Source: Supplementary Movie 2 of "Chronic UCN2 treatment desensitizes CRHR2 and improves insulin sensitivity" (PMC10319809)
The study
UCN2 acts through the G protein-coupled receptor CRHR2, and earlier reports disagree on how it affects insulin sensitivity. The authors compare short and prolonged UCN2 exposure in mice, isolated muscle and cultured cells, and examine how the receptor responds to its ligand.

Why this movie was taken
It follows labelled ligand on living cells that carry the receptor. HEK293 cells transfected with human CRHR2 were treated with FAM-UCN2 and filmed by confocal microscopy over 24 h. Green is FAM-UCN2 (fluorescently labelled UCN2), red is LysoTracker (acidic compartments), blue is Hoechst (nuclei). Single merged panel, no printed clock; frame interval and ligand concentration for this movie are not stated. Scale bar 10 µm. Movie 1 has the same caption; companion movies show untransfected cells with FAM-UCN2 and transfected cells with saline.

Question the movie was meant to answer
Where is the labelled UCN2 relative to the cells and their acidic compartments, and does this change over time?

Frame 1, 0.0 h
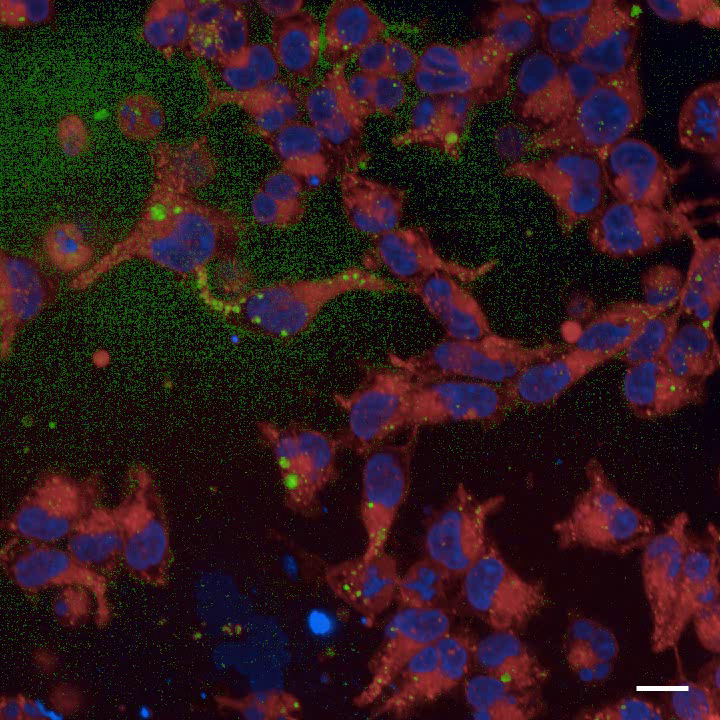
These HEK293 cells carry human CRHR2, a class B GPCR that normally couples UCN2 binding to Gs and cAMP. In other work, activated class B receptors recruit β-arrestin and are internalised; endosomes can then recycle receptor to the surface or send it to late endosomes and lysosomes (shown for the calcitonin-like receptor, PMC9001978), so sustained ligand can leave cells less responsive. The movie follows the ligand's side of this: FAM-UCN2 should reveal binding and uptake, and LysoTracker whether it reaches acidic compartments. The receptor itself is unlabelled, so its fate can only be inferred.

At the start, much of the FAM-UCN2 is still outside the cells, as an uneven haze in the cell-free spaces. The companion movies show the same haze over untransfected cells given ligand and none over saline-treated cells, so it is probably free ligand, unevenly mixed or unevenly lit. Some cells already hold ligand in discrete puncta, beaded along thin processes or clustered beside nuclei, and grains already line the junction and one protrusion of the upper pair, while many neighbours have almost none, probably because transfection gave them different receptor levels. One plane cannot separate surface clusters from early endosomes, and the largest blobs could be aggregates or autofluorescent bodies, since a few saline-treated cells have similar ones. LysoTracker fills most cytoplasm diffusely with only faint grains, so delivery to lysosomes cannot yet be judged; fluorescein also dims in acid, which could hide ligand there. Most cells are attached and spread with intact nuclei, though a few are rounded with condensed or fragmented chromatin, either dividing or dying.

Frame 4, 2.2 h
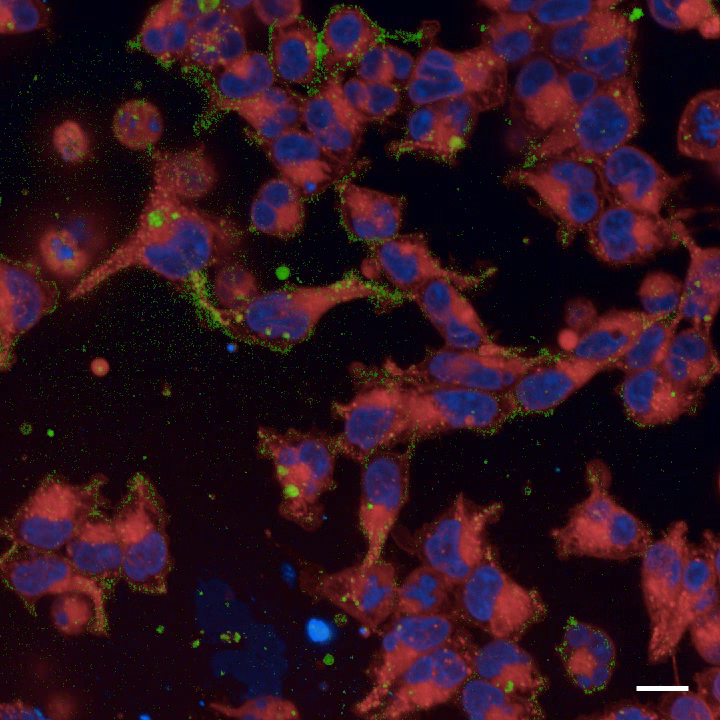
FAM-UCN2 is now collecting at the cell surface. A grainy rim, at first visible only at a few places such as the upper pair's junction, is widespread by 1.5 h and stronger by 2.2 h, following cell margins and thin protrusions, and even one rounded cell. This fits ligand binding to CRHR2 on the plasma membrane. Untransfected cells given the same ligand form no such rim in the companion movie, which makes general sticking to HEK293 membranes unlikely; the uneven rims here probably reflect differing receptor levels.

Over the same period the extracellular haze fades sharply. It fades over untransfected cells too, so receptor-bearing cells depleting the medium cannot be the main reason; mixing, adsorption or a falling background is likelier. Binding at nanomolar affinity usually takes minutes. The 0.8 h image only repeats the first one, so the rim could have spread at any time between 0 and 1.5 h and no slow step needs explaining.

The larger bright puncta largely persist, with no clear wave of new ones, so endocytosis has not visibly outpaced surface binding. LysoTracker now looks more concentrated beside many nuclei, well away from the rims. The early puncta far outnumber those in untransfected or saline-treated cells, so most probably carry ligand, but some of the largest bodies may be autofluorescent.

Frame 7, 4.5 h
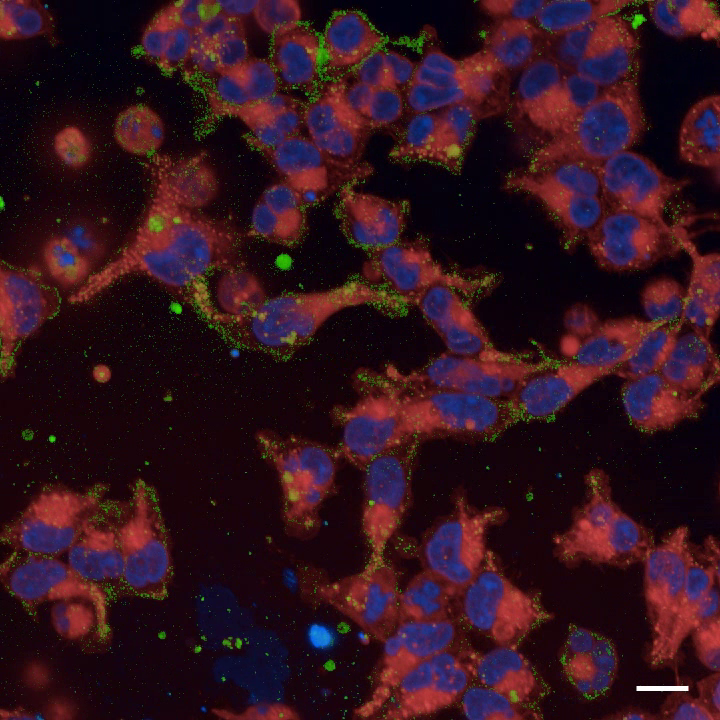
Ligand at the surface now seems close to a steady state, while some of the ligand-bright bodies inside cells are turning acidic. The grainy FAM-UCN2 rim persists on the same margins and protrusions with only modest local thickening. Continued binding offset by dissociation or uptake could hold it there, as could saturated sites; these frames cannot tell which.

Several large puncta beside or over nuclei shift from FAM-dominated to mixed FAM and LysoTracker signal, gradually from about 3 h. Free FAM-bright particles between the cells show no such shift, so the change probably reflects the cellular compartment: endosomes or lysosomes acidifying, gaining LysoTracker and perhaps dimming fluorescein. Smaller LysoTracker grains also become more distinct in many cells, some with FAM signal, which may be early delivery from the surface or simply better dye loading.

The large bodies were present before the rim, so their acidification does not show that receptor-bound UCN2 has reached lysosomes. Most visible ligand remains peripheral.

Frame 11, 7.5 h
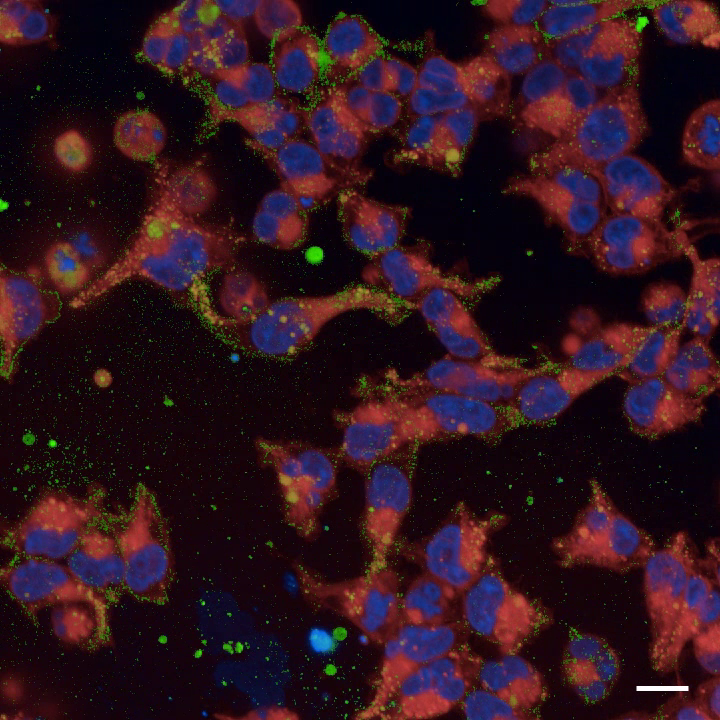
The cells now appear to be moving ligand into acidic compartments, and the surface coat has passed its peak. Small grains carrying both FAM-UCN2 and LysoTracker have become more numerous beside nuclei and along processes, including in cells with no large early bodies; such mixed signal occupies about 7% of the cell interior at 4.5 h and about 9% by 6.0 h. The FAM-UCN2 rim keeps strengthening until about 5 to 6 h, then begins to thin, so that by 7.5 h it is back near its 4.5 h level. The loss is clearest on the left part of the upper cluster; the elongated cell has hardly changed and the lone rounded cell has not thinned. Because these grains follow the rim, they support receptor-mediated endocytosis and delivery to late endosomes or lysosomes better than the large early bodies did. Uptake may be starting to exceed replacement at the surface, perhaps because fewer receptors return there.

The evidence is still indirect. Ligand specks also increase on the cell-free substrate, so a small focus shift could contribute where rims thin. Rising autofluorescence explains little of the mixed signal, which stays below 1% in saline-treated and untransfected cells over the same hours. Two rounded cells, one with fragmented chromatin, gain broad FAM-channel signal, probably from failing membranes or autofluorescence rather than receptor uptake. Much ligand remains on margins and protrusions, so clearance is slow and partial.

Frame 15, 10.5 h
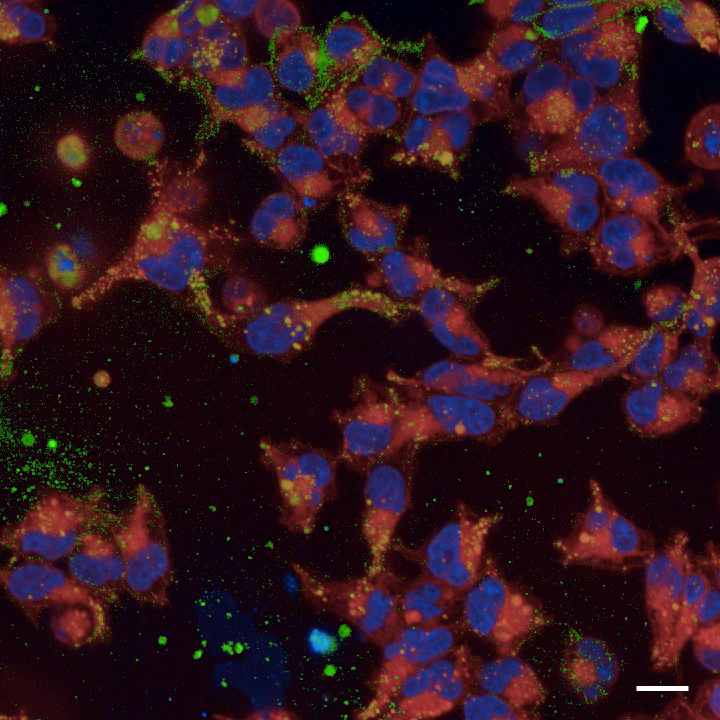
The balance of cell-associated ligand keeps moving from the surface to acidic compartments. In the elongated cell, the grainy FAM-UCN2 coat around the cell body wears away, with its last clear loss after 9.8 h, while bodies carrying both FAM and LysoTracker become larger and more numerous beside the nucleus and stand out as discrete grains along the process. Late endosomes probably grow by fusion and continued delivery, perhaps as receptor return to the surface lags. FAM persisting in these acidic bodies need not be intact UCN2, because the fluorophore can outlast peptide digestion.

The rim also fades on the lower-left cluster and its neighbour at the edge, but the upper pair of cells keeps dense surface ligand, so clearance differs between cells, possibly with receptor level. Substrate-bound specks intensify beside the lower-left cluster, so a focal drop toward the coverslip may exaggerate rim loss; it explains the sustained enlargement of mixed bodies less well.

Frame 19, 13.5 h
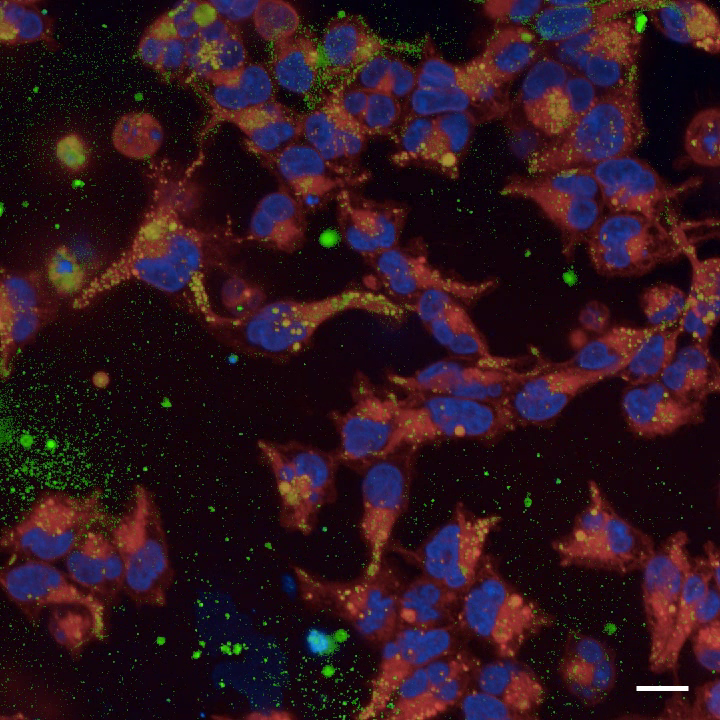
The cells that held surface ligand longest are now clearing it too. In the upper pair, the FAM-UCN2 coat outlining both cells thins progressively after about 11 h, leaving mainly a patch at their junction and grains on nearby protrusions, and the isolated rounded cell near the lower edge also loses most of its surface specks. The difference I noted between cells therefore looks more like a delay than a failure to clear, perhaps because a larger receptor pool takes longer to empty.

Specks on the bare substrate persist beside the lower-left cluster, which argues against general bleaching, though a focal drop could still contribute. Meanwhile, bodies carrying FAM and LysoTracker multiply over the elongated cell's nucleus, and a large perinuclear cluster in the upper-right group becomes more FAM-rich. Continued endosomal delivery with little receptor returning to the surface would explain both trends, but dissociation could also strip the rim, and the unlabelled receptor may not share its ligand's fate.

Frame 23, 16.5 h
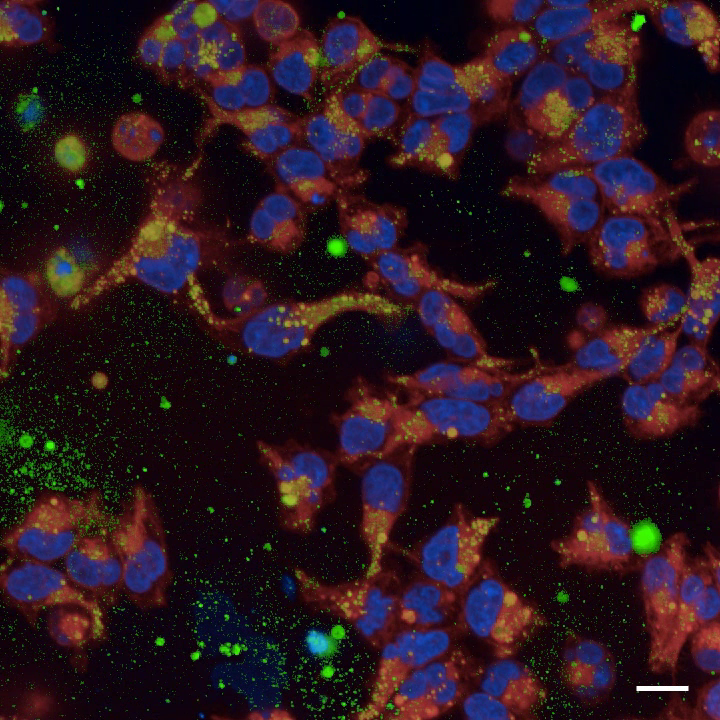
The last dense surface pools are now emptying, leaving most cell-associated FAM-UCN2 in acidic compartments. The upper pair loses most of its remaining junctional patch and nearby protrusion grains by 15 h, and a neighbour at the top edge of the upper-right group loses its speckled coat over about the same time. This supports delayed clearance rather than failure to clear. Fine specks on the bare substrate persist or increase, so bleaching or ligand exhaustion alone explains the loss poorly, though a focal drop remains possible.

Inside cells, clusters of mixed FAM and LysoTracker grains become more FAM-rich, especially beside nuclei in the upper-right group and in a small isolated cell in the centre. Continued delivery and fusion probably load these late endosomes or lysosomes, but a rise in their pH would also brighten fluorescein and weaken LysoTracker.

The large FAM-bright sphere that arrives beside a cell by 15 h carries no visible LysoTracker and is probably a settled aggregate or debris, not uptake.

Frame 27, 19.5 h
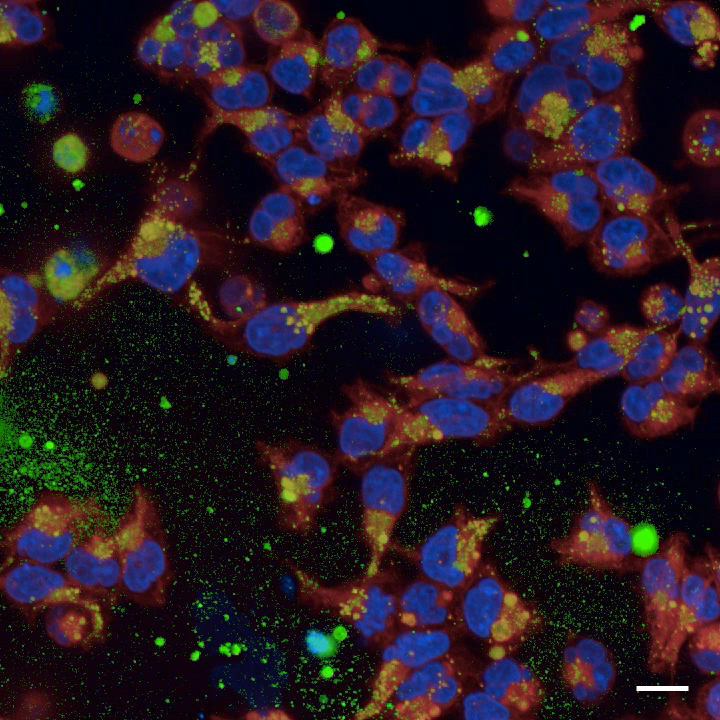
The cells are now mainly concentrating FAM in acidic compartments, with little ligand left at their surfaces to feed them. In the lower-left cluster, juxtanuclear areas that were mostly LysoTracker at 16.5 h become grainy and FAM-rich by 19.5 h, and similar clusters sharpen beside nuclei in the central chain, most clearly from about 18 h. The surface coat on the lower-left cells had faded hours earlier, so this late gain probably reflects fusion of small endosomes and retention of fluorophore after peptide digestion, plus slow uptake through remaining receptors. Rising lysosomal pH, LysoTracker loss or autofluorescence could also contribute.

The substrate specks I used as a reference appear and vanish between frames and differ between regions, so they track focus more than ligand supply and were weak evidence against bleaching. The perinuclear clusters persist through these swings, which makes their enrichment more trustworthy than the earlier rim loss. Most adherent cells keep intact nuclei, so accumulation is not visibly killing them.

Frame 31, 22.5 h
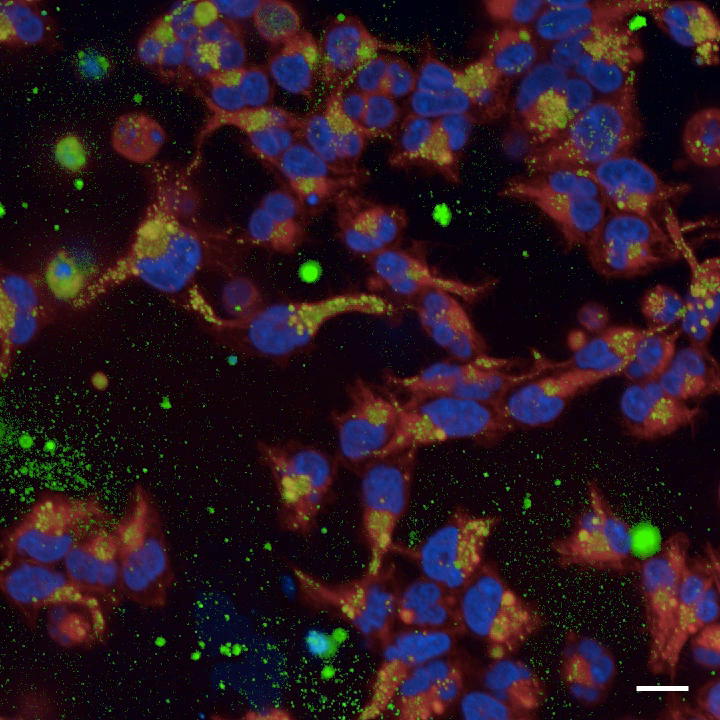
The cells have reached a plateau, with FAM held in acidic compartments and little sign of renewed surface binding. From 19.5 to 22.5 h, mixed FAM and LysoTracker bodies stay packed beside nuclei and along the elongated cell's process, with almost unchanged brightness and no clear growth, dispersal or loss. Uptake and loss may be balanced, or both may be slow. Lysosomes probably retain fluorophore after peptide digestion, and persistent LysoTracker argues against a wholesale collapse of acidity.

No continuous FAM-UCN2 rim returns. Few receptors at the surface would explain this, but so would depleted or degraded soluble ligand; only fresh ligand or a receptor label could separate them. The remaining FAM-bright particles do not prove that usable peptide is available: the large sphere still touches its neighbouring cell without being engulfed.

The lower-left cells keep nearly all the FAM brightness their juxtanuclear grains had gained by 19.5 h, although fewer grains now stand out. The nuclei were also slightly brighter at 19.5 h, so focus or illumination probably exaggerated the extent of that gain but did not create it. Most adherent cells still have intact nuclei.

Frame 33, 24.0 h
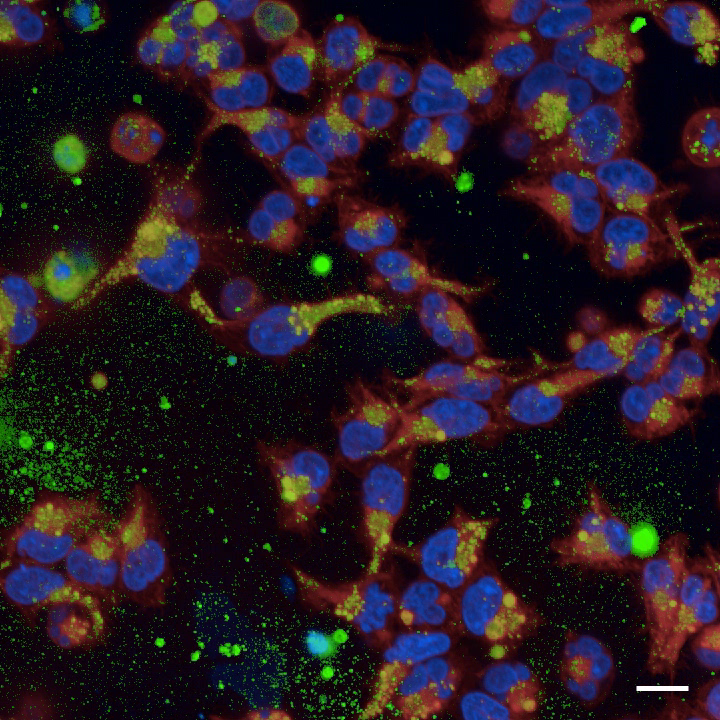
The cells end the 24 h still holding FAM in acidic compartments, with no visible change in the main pattern. Mixed FAM and LysoTracker bodies stay clustered beside nuclei and along the elongated cell's process. Their FAM signal brightens by 10 to 17% over the last 1.5 h, but the nuclei brighten by about 7% in the same images, so at most a small real gain continues. Probably little new ligand enters while the lysosomes clear fluorophore slowly.

FAM specks become denser on the bare substrate, including around the elongated cell, yet its margin regains no continuous coat. That fits few available surface receptors, but the specks may be adsorbed or aggregated peptide brought into focus, so they do not show that soluble UCN2 remains. Free FAM-bright particles drift or settle between cells without visible uptake.

Overall, ligand moves from a surface rim to acidic perinuclear compartments, consistent with CRHR2-mediated endocytosis. The companion movies support receptor dependence: by 24 h mixed signal occupies about 22% of the cell interior here, but only 3 to 4% in untransfected cells given ligand or in transfected cells given saline. Receptor internalisation and reduced signalling remain inferences. Most adherent cells keep intact nuclei.

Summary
CRHR2 is expected to bind UCN2 at the plasma membrane, then carry it into endosomes. These cells fit that route, although only the ligand is visible. At 0 h, FAM-UCN2 is mostly a haze outside the cells, with some early puncta and a few surface grains. A grainy rim on cell margins and protrusions is widespread by 1.5 h, the next new image, and strongest at about 5 to 6 h. Small grains carrying FAM and LysoTracker multiply from about 6 h while rims begin to thin. By 13.5 h most coats are reduced, and the last dense patch, on the upper pair of cells, largely goes by about 15 h. Between 13.5 and 19.5 h, FAM-rich acidic clusters build up beside nuclei, probably by delivery and fusion of endosomes. They then change little to 24 h, apart from a slight late brightening that the nuclei partly share, so entry and loss may be balanced or both slow. The cells retain FAM, but not necessarily intact UCN2, since the fluorophore can outlast peptide digestion.

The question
The movie answers most of this. FAM-UCN2 changes location clearly: outside cells and in scattered puncta at 0 h, mainly along cell margins at 4.5 h, divided between remaining surface patches and acidic grains at 13.5 h, and concentrated in juxtanuclear LysoTracker-positive areas at 19.5 and 24 h. That order supports uptake into late endosomes or lysosomes, and the second movie of ligand-treated CRHR2 cells repeats it. Untransfected cells given FAM-UCN2 show the same early haze but no rim, and mixed FAM and LysoTracker signal reaches only about 3% of their interior by 24 h, against about 22% here; saline-treated CRHR2 cells reach about 4% with no ligand. Binding and most uptake therefore appear to need the transfected receptor, judged from one or two fields per condition. Merged single-plane images cannot prove that FAM lies inside acidic compartments, and focus or pH-dependent fluorescein brightness could alter the apparent balance. The movies do not show that the receptor travels with its ligand, or that signalling falls.

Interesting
First, by 24 h nearly every adherent cell holds FAM-rich acidic bodies, including cells with little rim at 4.5 h. The controls make fluid-phase uptake and autofluorescence minor contributors, so low receptor levels working over many hours are the likelier cause. The pattern is fairly certain, its cause moderately so. Tagged CRHR2, to compare receptor level with uptake cell by cell, and a CRHR2 antagonist would test it.

Second, surface coats clear at different times: the elongated cell by about 11 h, the upper pair by about 15 h. In the second movie of ligand-treated CRHR2 cells, two very heavily coated cells also still carry patches at 13.5 h, after most other rims have gone. Larger receptor pools might empty more slowly. I am moderately sure of the delay, less of the cause, because focus varies. Surface-labelled receptor imaged in z-stacks, with β-arrestin or dynamin blocked, would test it.

Third, the cells appear hardly to divide in 24 h, although HEK293 cells usually double in about a day, and a rounded cell with condensed chromatin at the right edge never visibly completes division. No clear rise in nuclei appears in the companion movies either, including untransfected and saline-treated cells, so ligand signalling is an unlikely cause; Hoechst phototoxicity, LysoTracker stress or imaging conditions are likelier. This is tentative without cell tracking; dye-free cells and lower light exposure would test it.

